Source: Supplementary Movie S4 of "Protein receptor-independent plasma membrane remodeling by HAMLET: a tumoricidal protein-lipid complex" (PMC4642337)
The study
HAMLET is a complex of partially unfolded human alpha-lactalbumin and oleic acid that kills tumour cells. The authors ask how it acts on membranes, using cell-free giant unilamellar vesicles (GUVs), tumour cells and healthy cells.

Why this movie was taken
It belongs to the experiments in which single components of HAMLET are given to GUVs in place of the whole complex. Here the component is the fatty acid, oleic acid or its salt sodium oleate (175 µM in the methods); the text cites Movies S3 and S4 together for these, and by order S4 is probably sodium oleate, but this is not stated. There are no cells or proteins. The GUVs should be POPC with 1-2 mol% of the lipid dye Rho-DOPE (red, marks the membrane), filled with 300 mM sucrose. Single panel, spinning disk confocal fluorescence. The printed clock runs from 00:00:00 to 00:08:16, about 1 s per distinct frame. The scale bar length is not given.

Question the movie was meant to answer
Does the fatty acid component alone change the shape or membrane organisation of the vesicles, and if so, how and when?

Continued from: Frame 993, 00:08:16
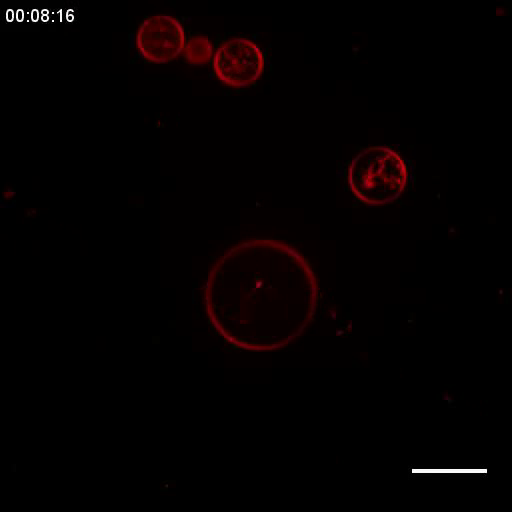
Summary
Protein-free POPC vesicles must spend any gained membrane area by changing shape, losing volume or storing membrane as buds and tubes. At 00:00:00 they are round with empty lumens. Three that never move sideways narrow steadily from the start: the isolated vesicle sinks from view by 00:02:30, one pair member by about 00:05:24, and the middle chain vesicle dwindles to a small filled disc. The others keep their size but prove slack when pulled: the largest vesicle turns oval from about 00:02:59, and a pair member stretches (00:03:28), then recoils after its broad contact ends (00:03:44). Both leave thin membrane tethers and later return to near where they began, drawn to a point. Tangled membrane appears inside the largest vesicle from about 00:04:27, the left chain vesicle from 00:05:26 and the freed vesicle by 00:06:47. From about 00:04:52 the largest vesicle's contents and rim cargo circulate. At 00:08:16 the survivors are round, closed and carry internal strands or clumps.

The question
This movie answers partly. Vesicle shape and membrane arrangement clearly change without protein: compare the empty lumen of the freed vesicle at 00:00:00-00:04:38 with its branched internal network at 00:08:16. Rho-DOPE shows no convincing lipid domains, and I saw no unambiguous rupture or fusion.

How the structures form is less clear. Stretching and at least some outward tubes come from flow and tethers, so they reveal spare area without showing what supplied it. Single-plane imaging rarely shows a structure's birth or its connection to the rim. In two companion single-panel movies of the same paper (S2 and S3, additives not labelled), the vesicles I measured stayed within about 4% of their size for over four minutes and 80 s respectively, so steady narrowing is not routine there. Earlier work saw no leakage or shape change with oleic acid alone at a HAMLET-equivalent dose (PMC2826418); dose, fatty acid form or lipid may differ. Without an untreated control, a known addition time or a stated fatty acid form, attributing the changes to oleate is plausible rather than proven.

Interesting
1. Internal membrane tends to appear when a pulled vesicle recoils: in the largest after its egg shape, in a tube-bearing newcomer as it rounds (00:03:58-00:04:02), in the left chain vesicle just after a brief teardrop, and in the freed vesicle near the end of its own. Slack, or the tether itself, may be taken inward, although movement through the plane could also reveal existing tubes. The freed vesicle's round section stays within a few percent of its starting size, which favours added area over volume loss if the network is its own membrane. Moderately sure. Test with z-stacks, a lumen dye for leakage, and photobleaching to check continuity with the rim.

2. Shrinkage is selective. The anchored pair member and the middle chain vesicle each halve their section width by about 00:04:25, their section areas falling at a nearly constant rate, while neighbours in contact hold their size. No cloud of shed membrane surrounds them. Adhesion to glass could drain or flatten them. Fairly sure of the difference, unsure whether area is lost. Test with z-stacks on passivated and adhesive glass.

3. The largest vesicle's fluid membrane probably circulates while the vesicle is held in place: a small vesicle on its rim returns to the same side about every 68 s, and its luminal tangle crosses in the same direction about every 33 s. Flow past an anchored vesicle could drive this, and it means that structures blinking in and out are often the same ones returning. Fairly sure of the recurrence, less of the drive. Test by stopping the flow and imaging in depth.

